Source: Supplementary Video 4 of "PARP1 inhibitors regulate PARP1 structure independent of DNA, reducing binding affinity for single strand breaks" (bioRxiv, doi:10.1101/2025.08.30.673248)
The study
The authors use atomic force microscopy (AFM) and bulk assays to examine how PARP inhibitors affect the purified human DNA-repair proteins PARP1 and PARP2, with and without DNA. The inhibitors differ in how strongly they trap PARP1 on DNA; talazoparib is the strongest trapper used.

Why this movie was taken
It is the talazoparib condition in a set of high-speed AFM movies of PARP1 and PARP2 with and without compounds. Purified PARP1 treated with talazoparib, without DNA, lies on mica in liquid at room temperature; there are no cells and no fluorescence. Colour is height, dark low to white high (bar -0.5 to 2.5, in nm; 0 is the mica surface). Scanning was at 300 lines/s, 256 x 256 pixels, so roughly 0.85 s per frame. The file appears to join several clips: the scale bar is 40 nm in the first frame and 20 nm in the last, so the printed clock (0.00 s first, 69.12 s last) probably restarts. The paper does not label individual spots in these frames.

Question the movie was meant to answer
What shapes do individual talazoparib-treated PARP1 molecules have, and how, if at all, do those shapes vary over time?

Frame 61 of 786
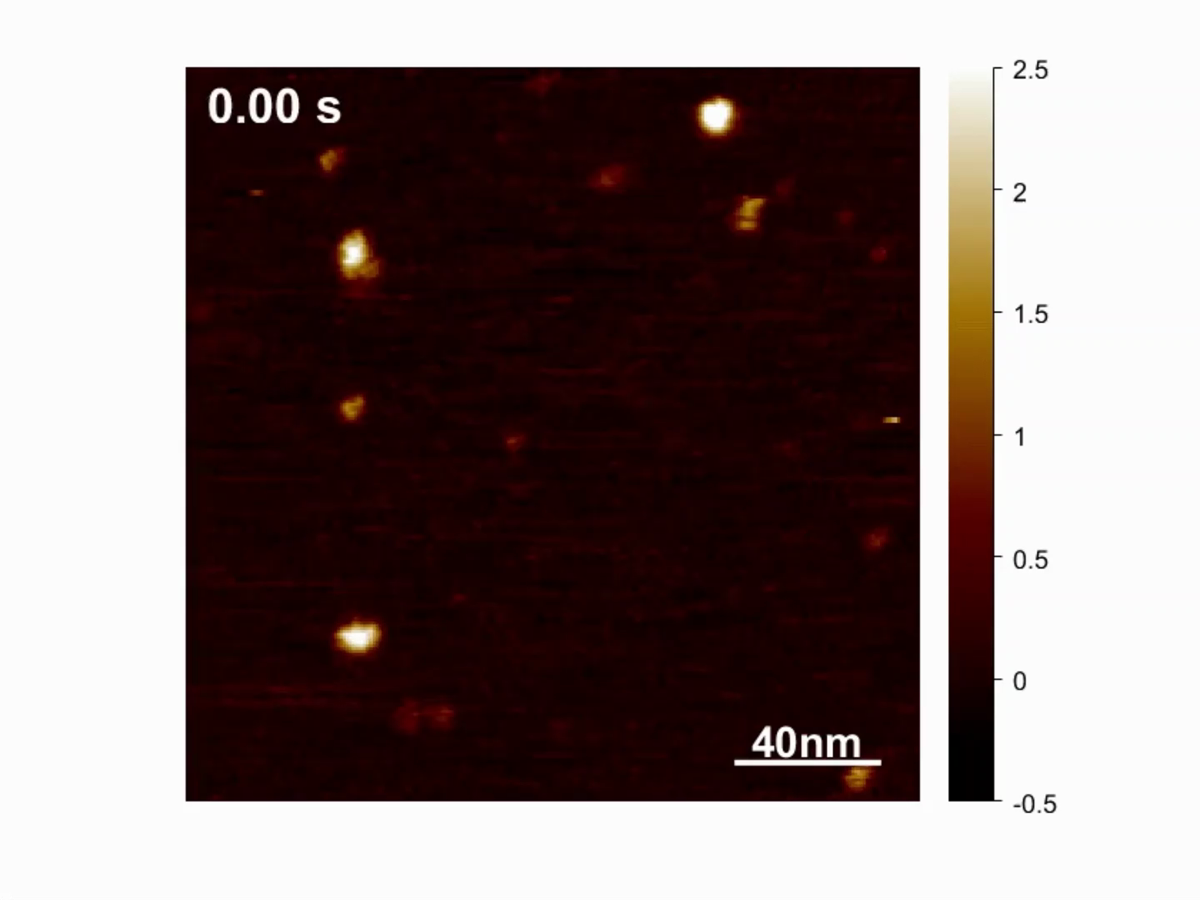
PARP1 is a DNA-break sensor of about 113 kDa, built from zinc fingers (Zn1, Zn2, Zn3), BRCT and WGR domains, and a catalytic region made of a helical domain (HD) and the NAD+-using ART domain. In other work, its domains without DNA behave largely like beads on flexible linkers. A break gathers them into a compact assembly and loosens the autoinhibitory HD, so ART can make poly(ADP-ribose). Talazoparib occupies the nicotinamide part of the NAD+ site. With no DNA here, the movie asks what shapes drug-treated PARP1 adopts by itself and whether its domains rearrange.

At this moment the protein is sparsely adsorbed and varied in form. Three particles reach about 2.5 nm or more and span roughly 10–14 nm, widened somewhat by the tip: one is round and compact, one slightly elongated, and one has a lower lobe beside its tall core. These are plausibly single PARP1 molecules with most domains clustered, the lobe perhaps a domain held less tightly, though small oligomers are possible. Smaller particles, about 0.5–1.7 nm tall, could be flattened or partly extended molecules, separate domains or fragments. One frame cannot show whether these forms interconvert, or whether talazoparib causes them.

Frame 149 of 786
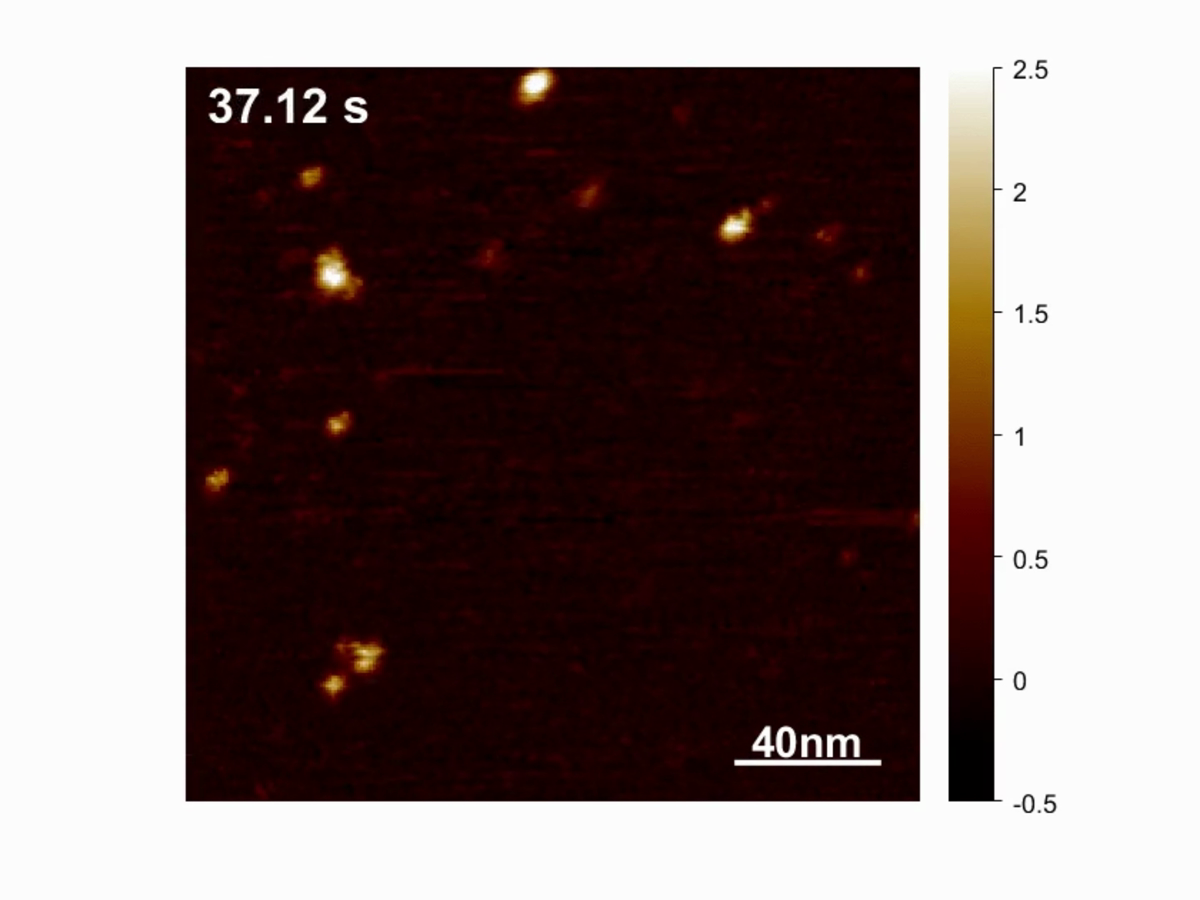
The drug-treated protein divides into tall cores that mostly keep their form and low material that moves between them. The large particle keeps its tall core and side lobe for 37 s. At about 20 s a mobile low particle drifts onto its edge, stays until 23–24 s and leaves, so a passing attachment can look like an extending domain.

The lower tall particle also gains a neighbour, which first appears about 17 nm away on bare mica at 1.3–2.6 s. The core does not shrink at that point, so the neighbour probably arrived from elsewhere and did not unfold out of the core. It roams 10–18 nm from the core's centre and from about 13 s stays as a second lobe. Meanwhile the core falls from at least 2.5 to about 1.8 nm and loses nearly half its apparent volume between 6 and 17 s, with no matching gain in the neighbour. Shedding of protein, perhaps helped by the tip, fits this better than domains merely spreading on linkers.

A low particle rises gradually from about 1.5 to 2.3 nm and gains roughly half again in apparent volume, so captured protein is likelier than gathering domains alone. Near it, the round tall particle is broken into streaks at 6.4 s, and a similar one sits about 50 nm away from 15 s, probably the same one pushed by the tip.

With talazoparib but no DNA, gathered cores are common but not all permanent, though the drug's own contribution needs the untreated comparison.

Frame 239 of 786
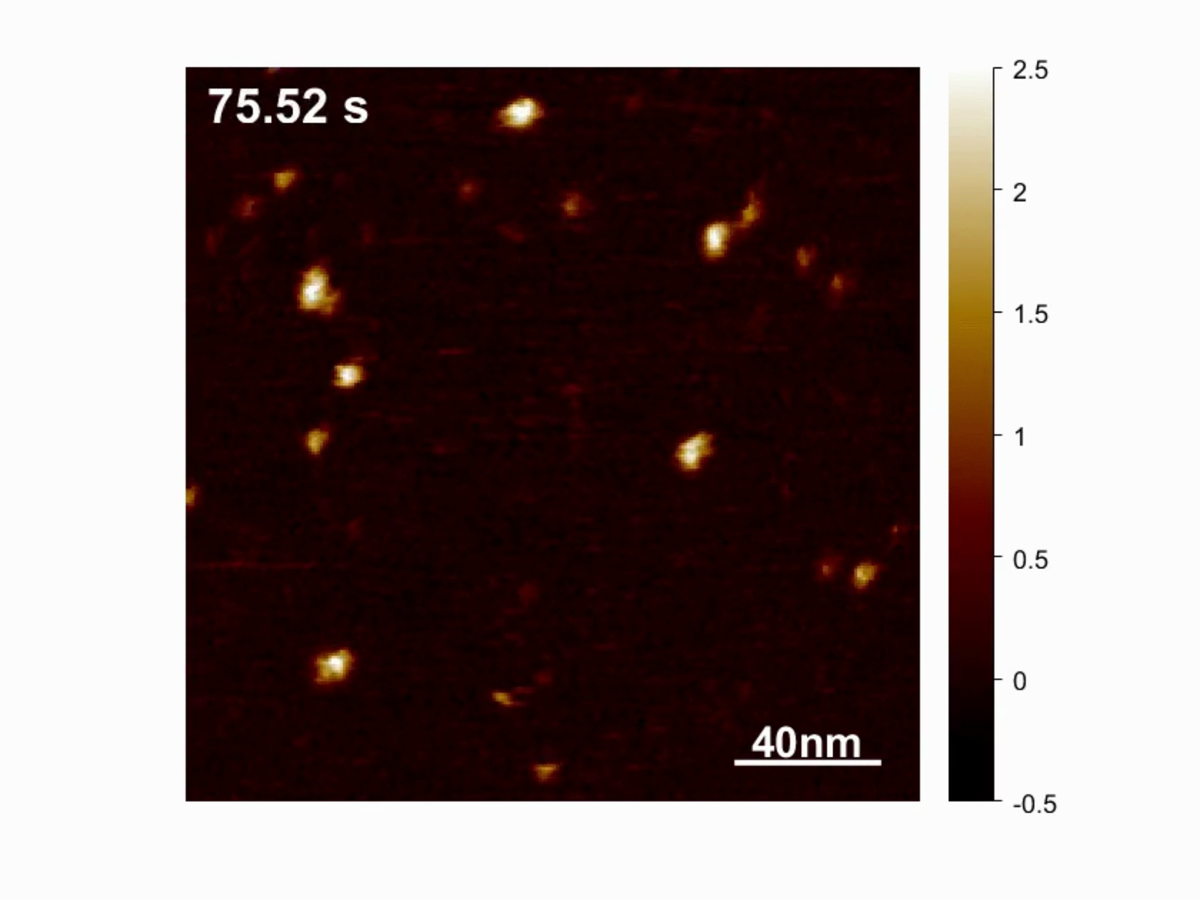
The lower particle's two lobes merge into a single body: they stay distinct to 47 s, then become one mass about 2.1–2.5 nm high between 48.6 and 50 s, which remains single-lobed to 75 s. Its apparent volume, about 135 nm³, is close to that of the two lobes together (about 150 nm³) but well below the original core plus neighbour (over 200 nm³). A shrunken core fusing with protein that arrived from outside therefore explains the event at least as well as one molecule re-packing its tethered domains, and the earlier loss was not reversed.

The tall particle with the side lobe keeps both features while its core shifts between round and elongated, and a small particle below it stays near 1.5 nm. Another tall particle has a faint low neighbour about 12 nm away, which becomes higher after a roaming low particle reaches that spot at 66–68 s, and a faint bridge joins them by 75 s. Captured protein is likelier here than a domain reaching out on a linker.

More protein also settles: tall particles appear on bare mica by 60 and 69 s, each one scan after a streak suggesting mobile protein. They probably arrived from solution or slid across the surface.

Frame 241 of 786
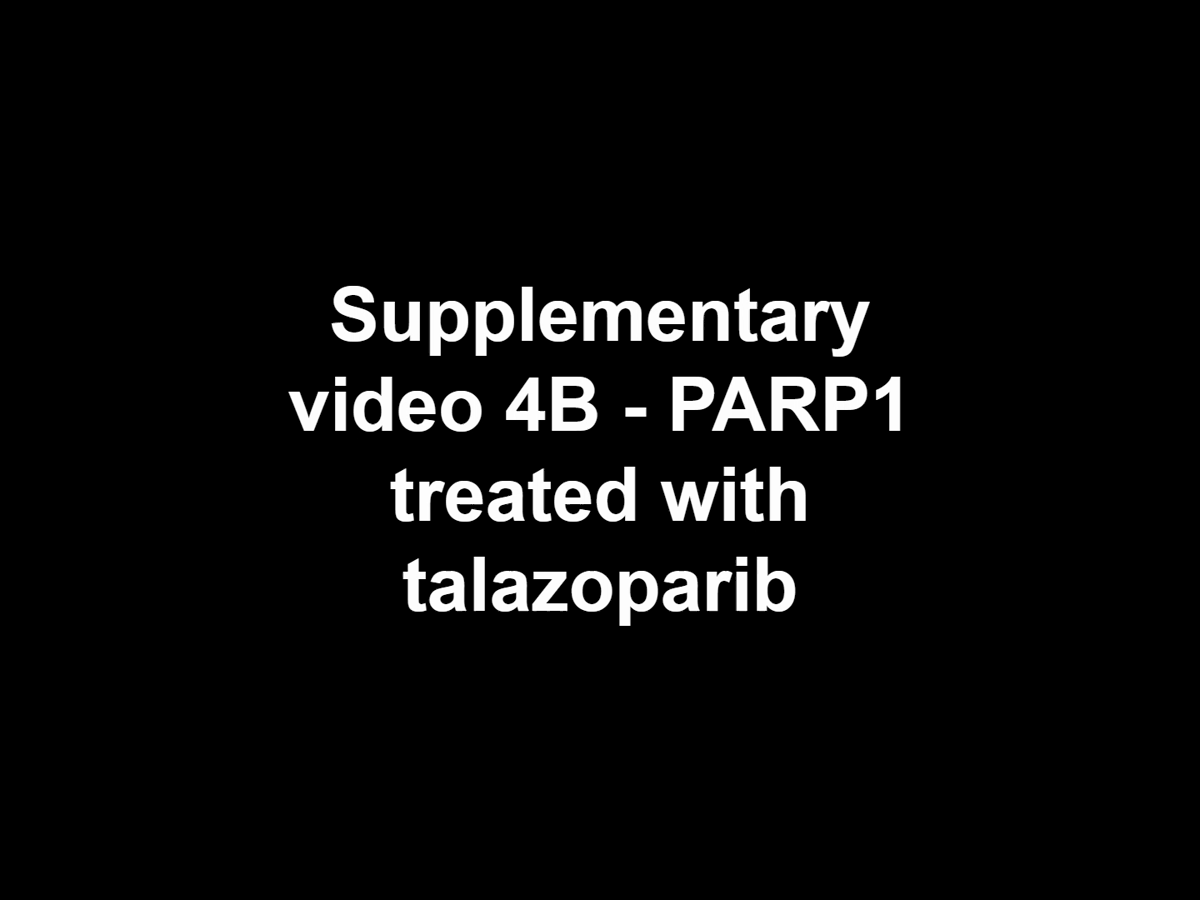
No PARP1 is visible here. A title card ends the first recording just after 75.52 s and introduces video 4B, again PARP1 treated with talazoparib, so the particles' disappearance is an edit and does not mean that protein left the mica. Particles in the next clip should be treated as new ones unless their arrangement matches, and its clock probably restarts.

The first clip leaves drug-treated PARP1 as tall compact cores amid smaller mobile protein. At least one core with a side lobe stays tall for over a minute, while another shrinks, holds a newly arrived lobe for about 35 s and then merges with it. That looks more like exchange and association between particles than proven opening and closing of one molecule, although domains on flexible linkers may still contribute. A second clip under the same treatment can test whether such rearrangement recurs. It still cannot show what talazoparib itself contributes, which needs the untreated protein.

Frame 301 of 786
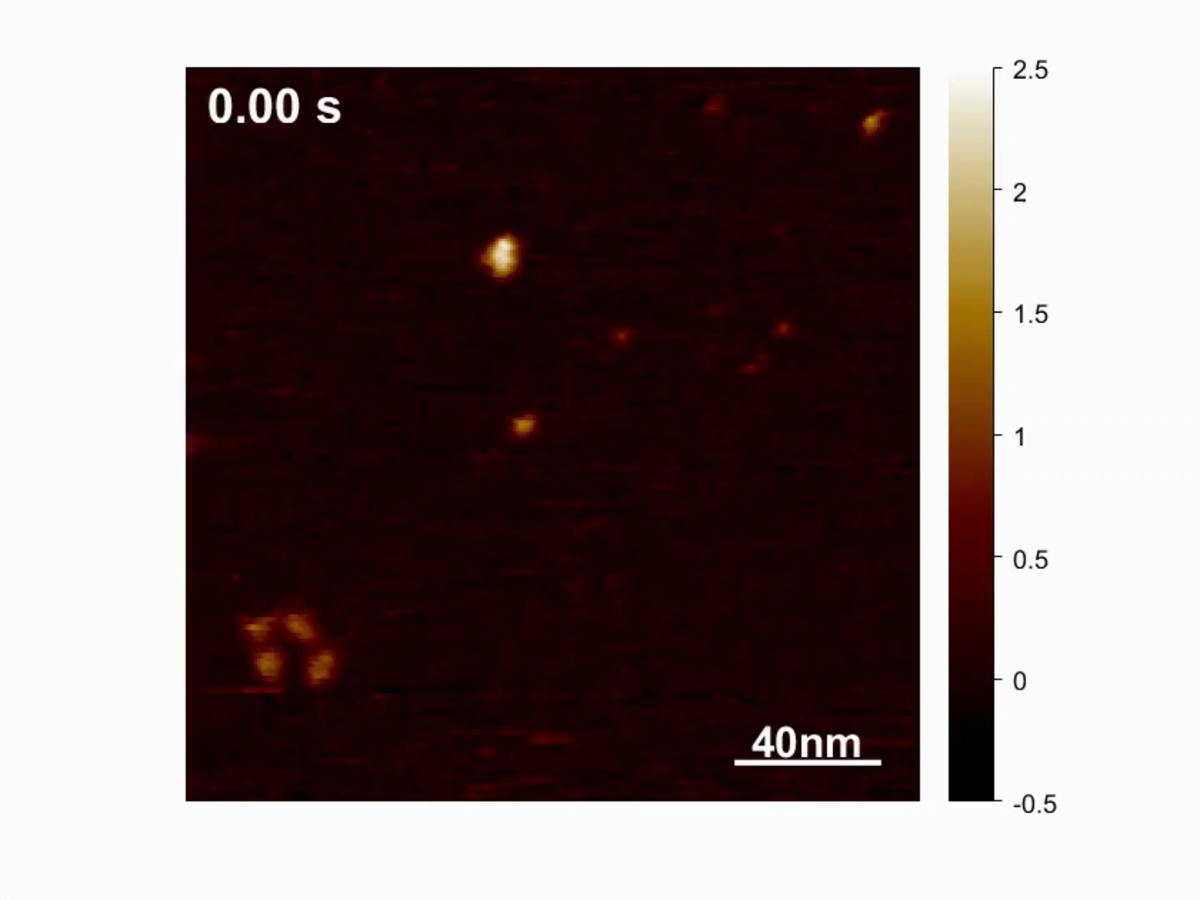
At the start of this second clip, talazoparib-treated protein again shows compact and open arrangements side by side. One particle is gathered into a body about 2.5 nm tall and 10–12 nm across, like the compact forms in the first clip. Elsewhere, four separate lobes about 1.3–1.7 nm high sit 10–15 nm apart in a ring-like group, spread over roughly 27 nm.

The group could be one PARP1 with its domains, or pairs of domains, held apart on flexible linkers too thin to resolve. Two molecules with two lobes each, four neighbouring molecules or a loose oligomer would look similar, and the lobe count does not identify domains. Isolated particles 0.8–1.7 nm tall may be flattened molecules or fragments. If the lobes later merge, the number and size of the bodies they form should help separate one molecule from several; at time zero, no rearrangement can be judged.

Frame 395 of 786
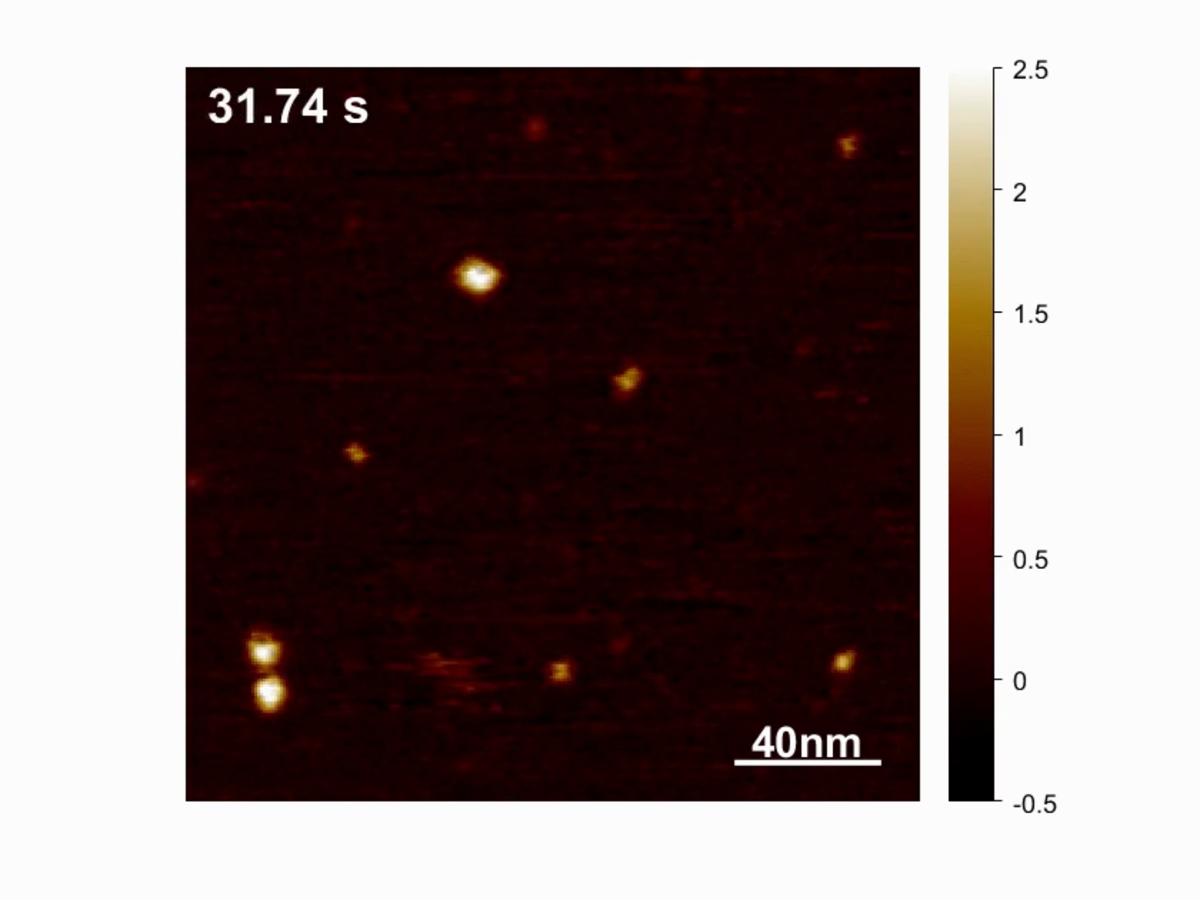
The open four-lobed group condenses between one scan and the next: by 1.0 s it is two touching lobes, each about 2.3–2.5 nm high and about 11 nm apart between centres, and the pair persists to 32 s. The gain in height as the low lobes vanish fits domains packing together. Each lobe, at roughly 130–150 nm³ in apparent volume, is about as large as the compact particle, so two neighbouring molecules that each gathered their own domains is the simplest reading, though one large assembly is not excluded.

A third, lower lobe is a visitor. It is absent at 1–3 s, arrives amid streaks at 4.1 s, shifts between places beside the pair, and leaves by 12.3 s, when a separate low particle lies about 19 nm away. The pair returns to its earlier volume, so the third lobe was not absorbed. This particle, or one like it, then wanders across the mica to a spot between the pair and the compact particle.

The compact particle stays tall while its long axis changes, probably by turning or modest domain shifts. Other small particles appear and relocate, some beside streaks, so they are weakly held on mica and could be fragments or loosely adsorbed protein.

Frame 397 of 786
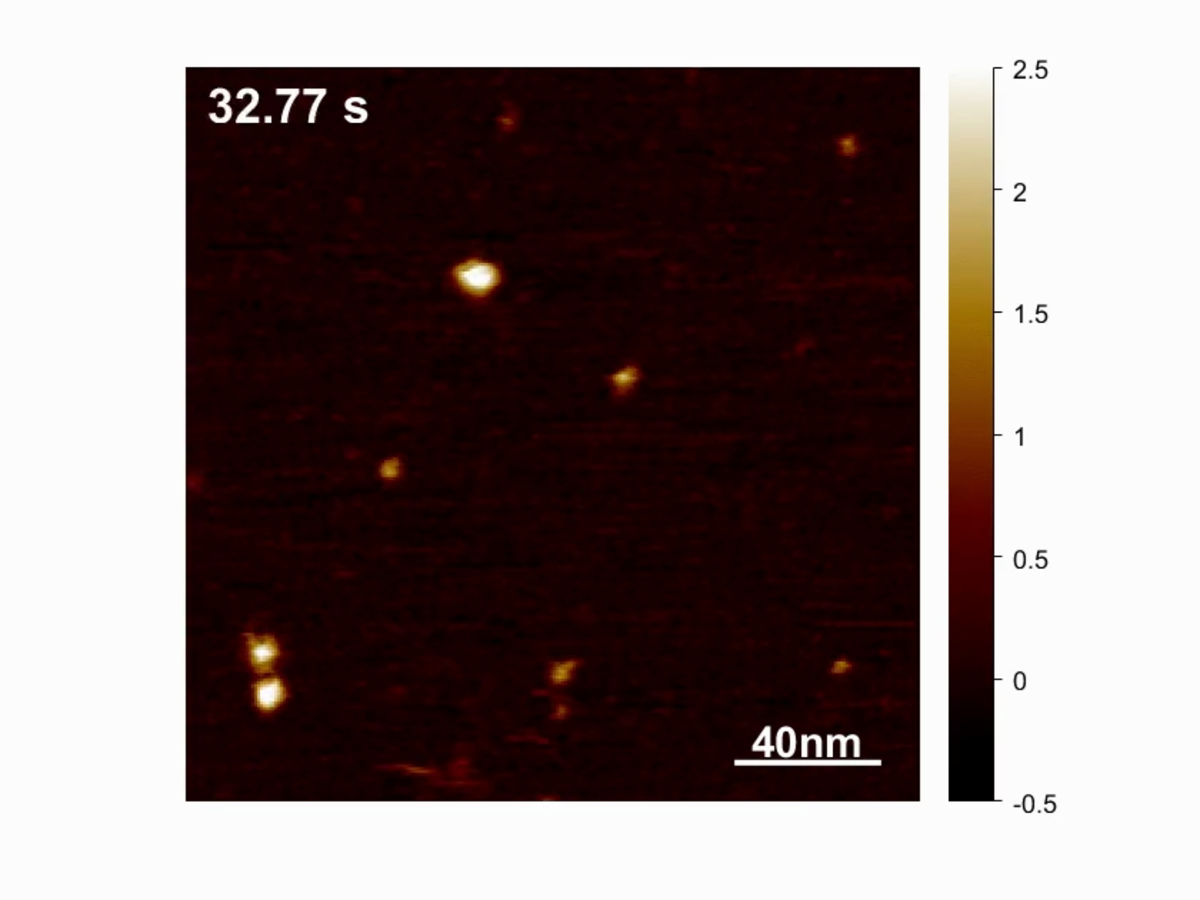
Over about one second, drug-treated PARP1 keeps its gathered forms while the smallest particles move. The tall compact particle and the two-lobed pair hold their height, position and roughly 11 nm spacing, so the gathered state is stable, even though the earlier condensation took no more than about a second.

A particle about 1.5 nm high shifts roughly 10 nm across the mica while its larger neighbours stay put. It is probably the low particle that has been wandering in this area, so it behaves as a weakly adsorbed fragment or small protein, moved by diffusion or a push from the tip. Another low particle gains a fainter lobe, about 1 nm high, roughly 10 nm away. That could be a domain extending on a linker, but passing protein is equally plausible: streaks from something mobile vanish nearby and similar ones appear elsewhere. The lobe needs to persist, or move with its neighbour, before it counts as a shape change.

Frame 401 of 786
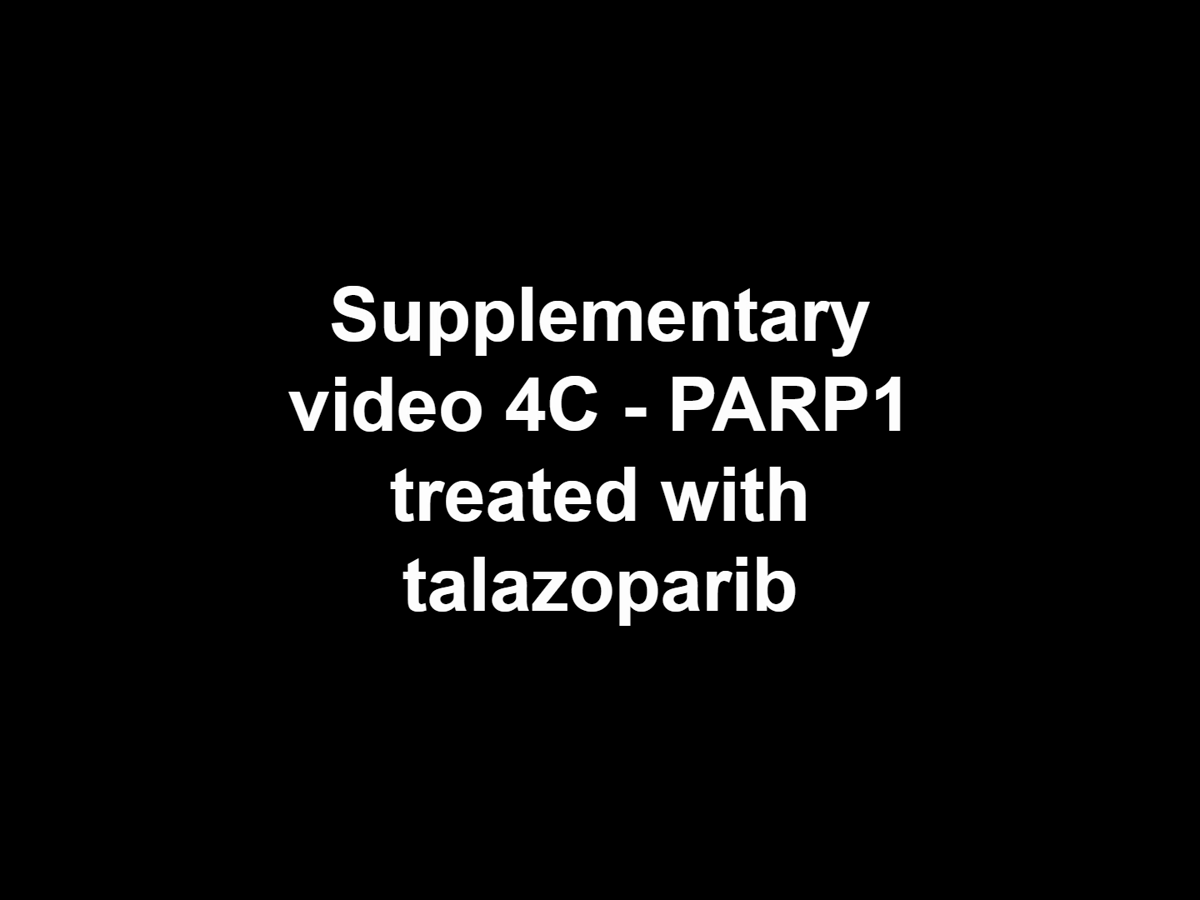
No PARP1 is visible here: a title card ends the second recording shortly after 32.77 s and introduces video 4C, again talazoparib-treated PARP1. The particles' disappearance is therefore an edit, and the faint lobe beside the low particle cannot be followed long enough to tell an extended domain from passing protein.

The second clip adds one clear rearrangement, in which an open group of low lobes became two taller lobes within about a second and held that form to the end, while a compact particle stayed gathered throughout. The group closed but was not seen to reopen, and each lobe matches the compact particle in size, as if two molecules had each gathered. The low third lobe came and went as a separate particle. Domains packing along flexible linkers fit the closing; association between molecules may add to it. The third clip should be read as new particles, probably with its clock restarted.

